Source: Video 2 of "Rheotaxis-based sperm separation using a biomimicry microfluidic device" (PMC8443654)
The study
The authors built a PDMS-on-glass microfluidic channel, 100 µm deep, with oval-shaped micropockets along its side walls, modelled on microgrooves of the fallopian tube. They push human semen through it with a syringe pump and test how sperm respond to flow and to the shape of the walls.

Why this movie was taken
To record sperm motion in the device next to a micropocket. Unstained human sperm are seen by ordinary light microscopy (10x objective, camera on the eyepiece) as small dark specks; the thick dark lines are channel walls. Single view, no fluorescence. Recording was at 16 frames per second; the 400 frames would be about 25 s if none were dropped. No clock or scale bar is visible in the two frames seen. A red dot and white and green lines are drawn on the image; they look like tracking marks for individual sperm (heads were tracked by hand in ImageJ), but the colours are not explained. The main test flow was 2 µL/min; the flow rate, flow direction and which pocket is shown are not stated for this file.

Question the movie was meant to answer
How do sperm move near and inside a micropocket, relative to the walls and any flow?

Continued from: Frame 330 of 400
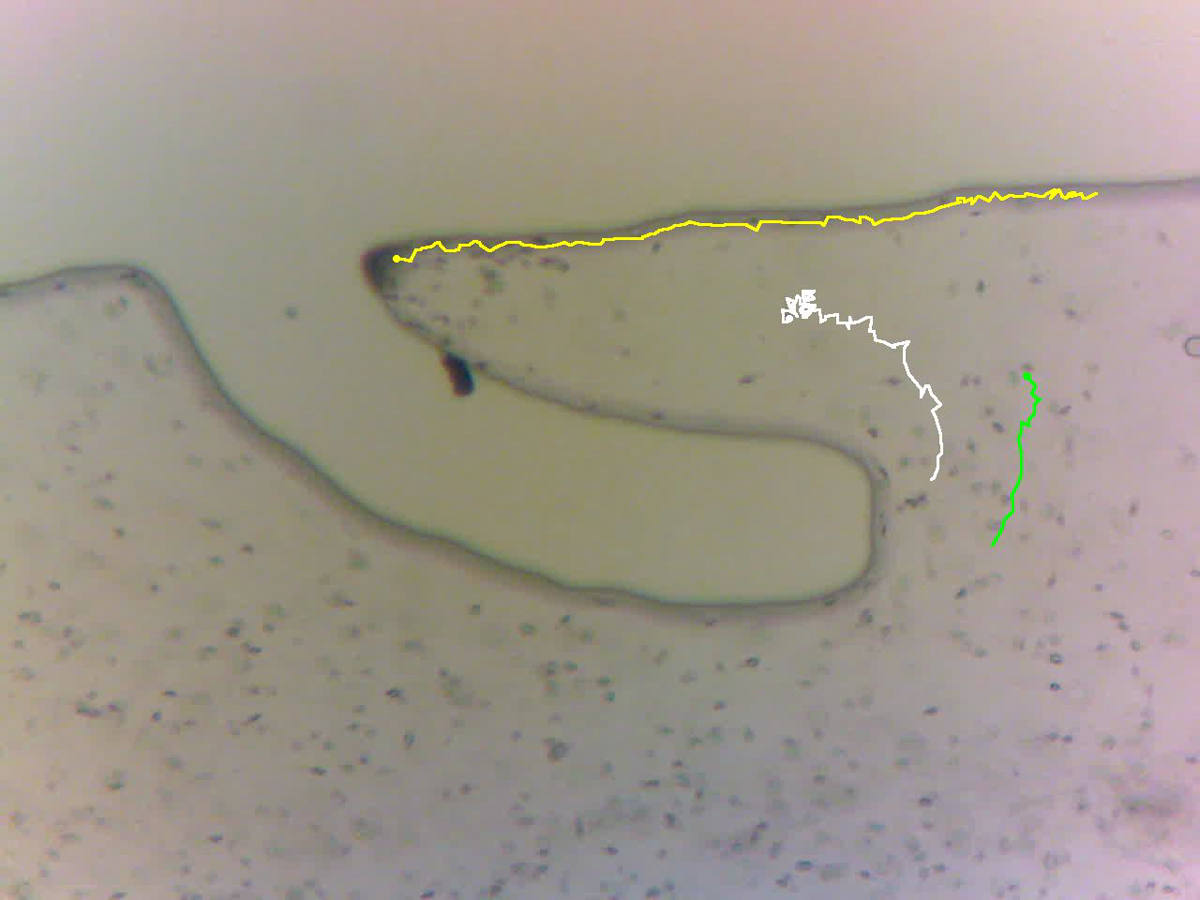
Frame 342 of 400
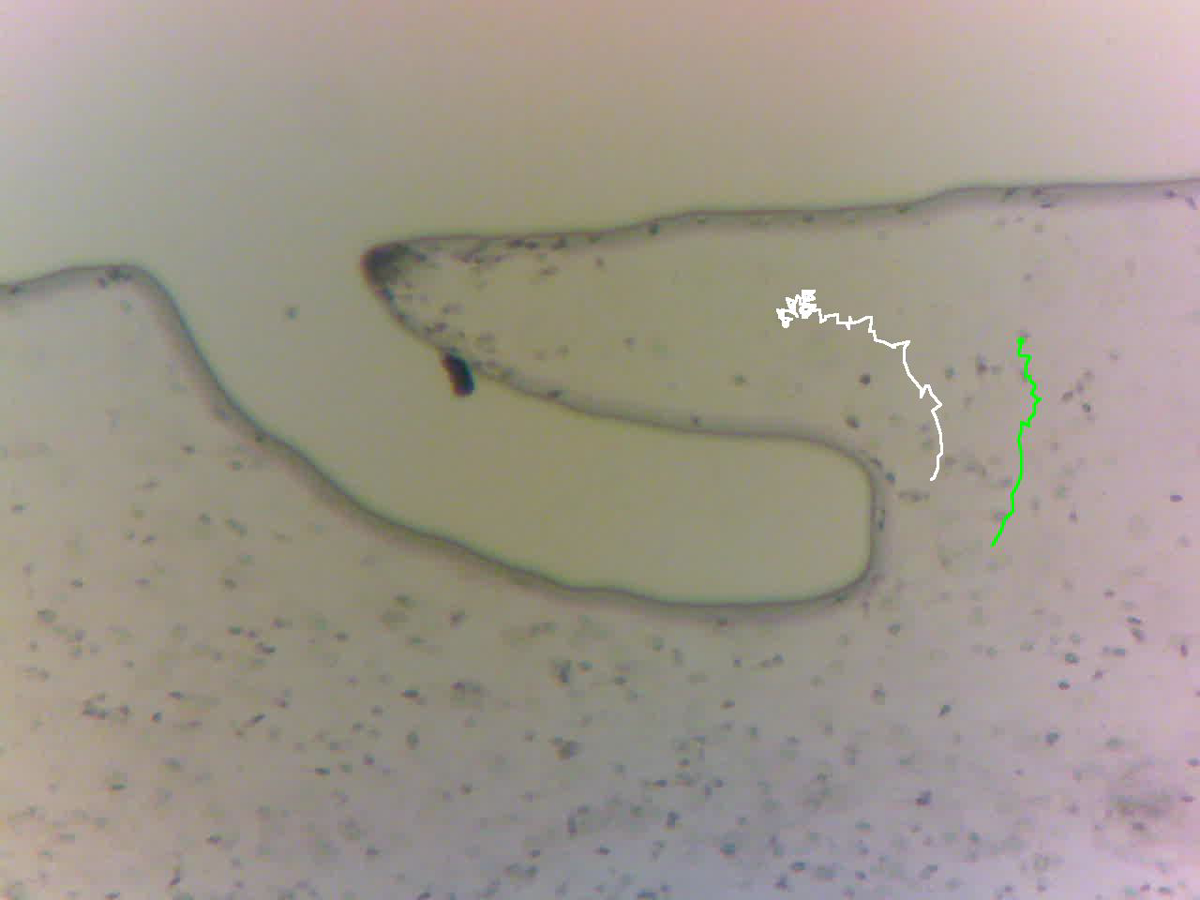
Cells pass both ways through the pocket while its tip stays packed. Over this 0.75 s the ninth sperm resumes its inward advance across the mouth in uneven steps, with short pauses. The main stream is at a lull, with unmarked heads in the mouth barely drifting downstream, so little flow opposes or carries it and its own flagellum probably supplies the advance; hand tracking could exaggerate the steps. It has not reached a wall. The round body has left the view downstream.

The sixth sperm's track makes one last small move into the apex before it ends, so retention stays untested. With that track gone, unmarked heads are visible strung along the outer wall and bunched just before the tip. Those along the wall are not a queue of arrivals: several are moving outward, toward the mouth. Because they do so while the stream is slack, they are probably swimming out under the same wall guidance that brings others in.

The seventh barely progresses, consistent with weak swimming in sheltered fluid or a loose attachment.

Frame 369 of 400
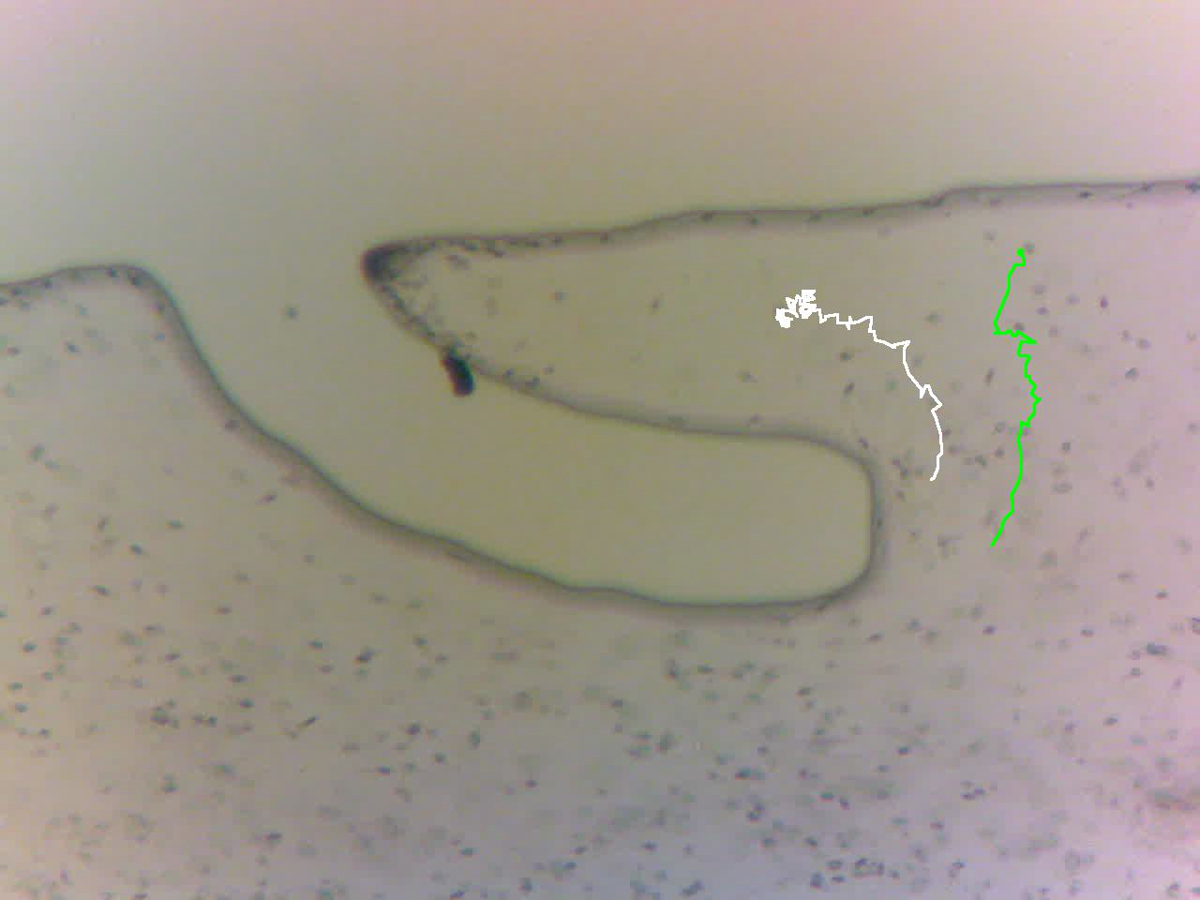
The pocket is losing sperm along its outer wall while the ninth cell still works its way across the mouth. Through this 1.7 s a loose file of unmarked heads runs outward along that wall from mid-pocket, continuing into the mouth and downstream, while fewer run tipward. Wall following therefore serves exit as well as entry.

The ninth sperm first steps tipward and barely advances for most of a second. It then surges toward the outer wall in roughly a third of a second and slows, still short of contact. The main stream swells again over the same period, peaking near the time of the surge, and drift in the mouth slants toward the outer wall, so fluid may have added to it. Yet the cell ends with almost no net downstream displacement while unmarked heads in the mouth shift downstream, so its flagellum probably provides much of the thrust. Delayed hand tracking could exaggerate the burst.

The seventh again only jitters in place, so weak swimming or loose attachment remains likely. The blind tip stays packed, but heads in both approaches rearrange, so the collection remains partly motile.

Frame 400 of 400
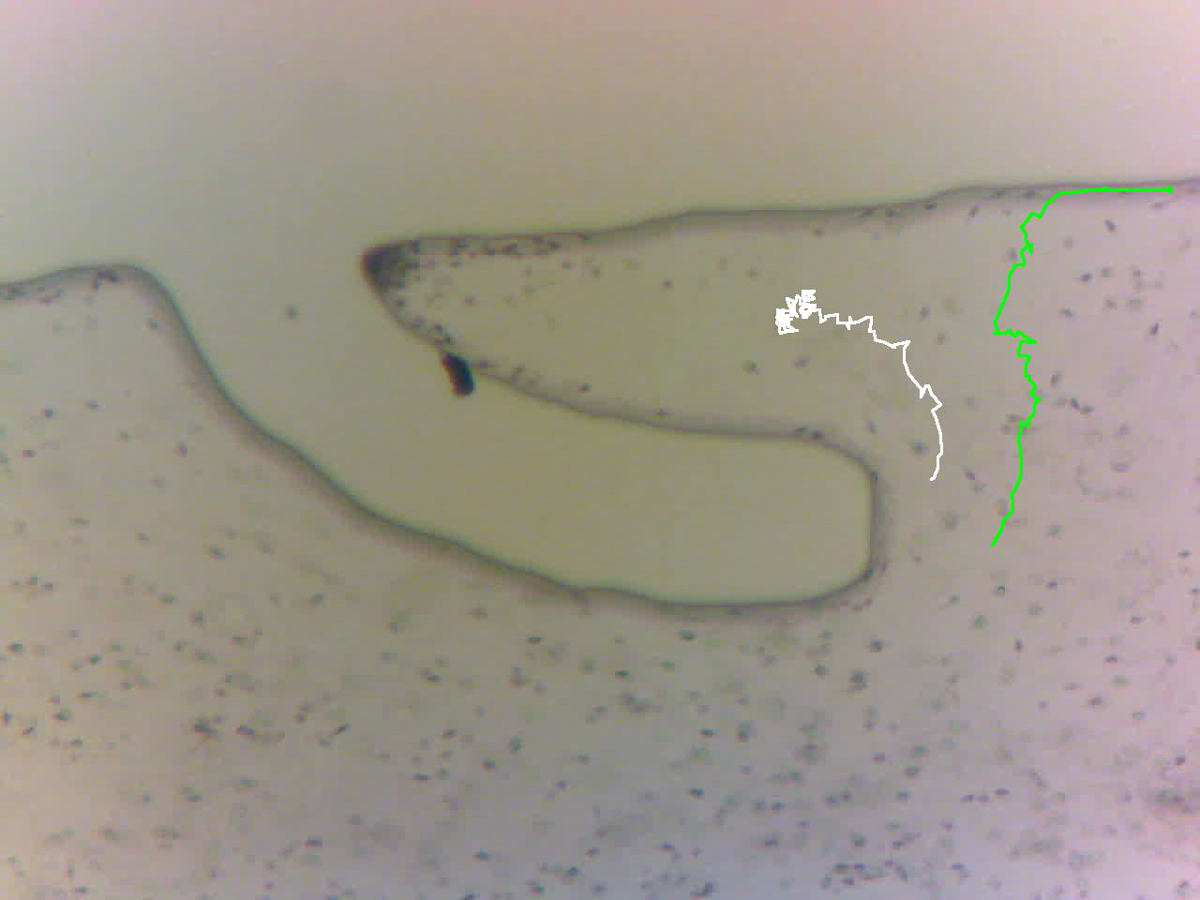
The outer wall turns sperm outward as well as inward. Over about 1.9 s the ninth sperm finishes crossing the mouth and meets that wall about halfway through, already angled downstream. Its track then runs straight along the PDMS out of the pocket's mouth until nearly out of view. That wall run is less secure than the approach, because the mark jumps ahead once and no head can be made out clearly beneath it. Unmarked cells make the same point more safely: several run outward along this wall, including one just behind the mark, while others run tipward along it.

The outward runs persist as the main stream slackens, and are several times faster than the drift of heads in the mouth, so flagellar thrust probably drives them. In other channels, human sperm near walls tend to swim upstream under moderate shear (PMC4031982); here upstream turning is not obligatory. The angle at which a cell meets the wall probably decides its direction.

The seventh still jitters. The tip stays packed with some rearrangement, so probably arrivals and departures roughly balance; lasting retention of any one cell remains unproven.

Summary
Human sperm enter and leave this pocket by swimming, guided by its walls and sheltered from a pulsing stream. Times assume 16 frames per second with none dropped. Heads are packed at the blind tip from the start. The first marked sperm meets the outer wall at about 1.5 s, and its track reaches the tip by 8 s. Tracks of the second and fourth follow the finger's inner wall to the tip, at about 11 and 16 s, and the sixth follows the outer wall there by 21 s. A second hand-trace of the same recording (Supplementary Video 1) agrees on the second and sixth cells' routes and destination but has them arriving at about 14 and 22 s, so single cells are not securely followed in the crowd.

The main stream runs toward the finger's free end, so the pocket opens downstream. It pulses: surges near 5, 7, 13, 17–20 and 22.5 s, lulls near 14–16.5 and 20–21.5 s. It probably carries the eighth sperm out of the mouth from 17 to 20 s, while the seventh, deeper in, stays in place. Meanwhile unmarked sperm leave along the outer wall, notably from about 9 to 15 s and from 20 s to the end.

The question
Near the pocket, sperm meet walls at an angle, turn and follow them, with brief excursions; others cross open fluid, loop, stall or drift. The movie answers the question partly. Frames 45–126, 180–260 and 268–330 show tracks following walls to the tip. Frames 141–234 and 331–400 show unmarked cells following the outer wall outward, and frames 206–230 and 264–282 show single heads leaving the crowd, so the tip is not a one-way trap. The fourth cell swims inward equally fast when the main stream peaks and after it falls by half (frames 192–232), which supports shelter and flagellar thrust. The cells were hand-picked, mostly while entering, so the marks overstate recruitment. Without a known flow rate, a no-flow control or immotile cells, rheotaxis cannot be separated from wall guidance.

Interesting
First, the outer wall carries sperm both ways. Contact angle, rather than obligatory upstream turning, may set direction. I am confident of the two-way traffic, which many unmarked cells show, but unsure of the cause. Measuring many contact angles with flow off, steady and reversed would test it.

Second, the fourth sperm looped tightly for about a second, then swam progressively toward the tip, while the seventh went from progress to jitter. This could mean switching of flagellar beat, perhaps through calcium, or transient attachment. I am fairly sure of the change in movement, less so of the mechanism, and part of the jitter is marking error. High-speed flagellar imaging with a calcium indicator would separate them.

Third, the tip stays equally dense for 25 s although cells arrive and leave. Its dark core flickers more than an equally dark fixed object, so it is probably not wholly dead or stuck; arrivals and departures may balance around a slower core. My confidence is moderate for exchange and low for the core. Live/dead staining, sparsely labelled sperm and longer recording would test it.

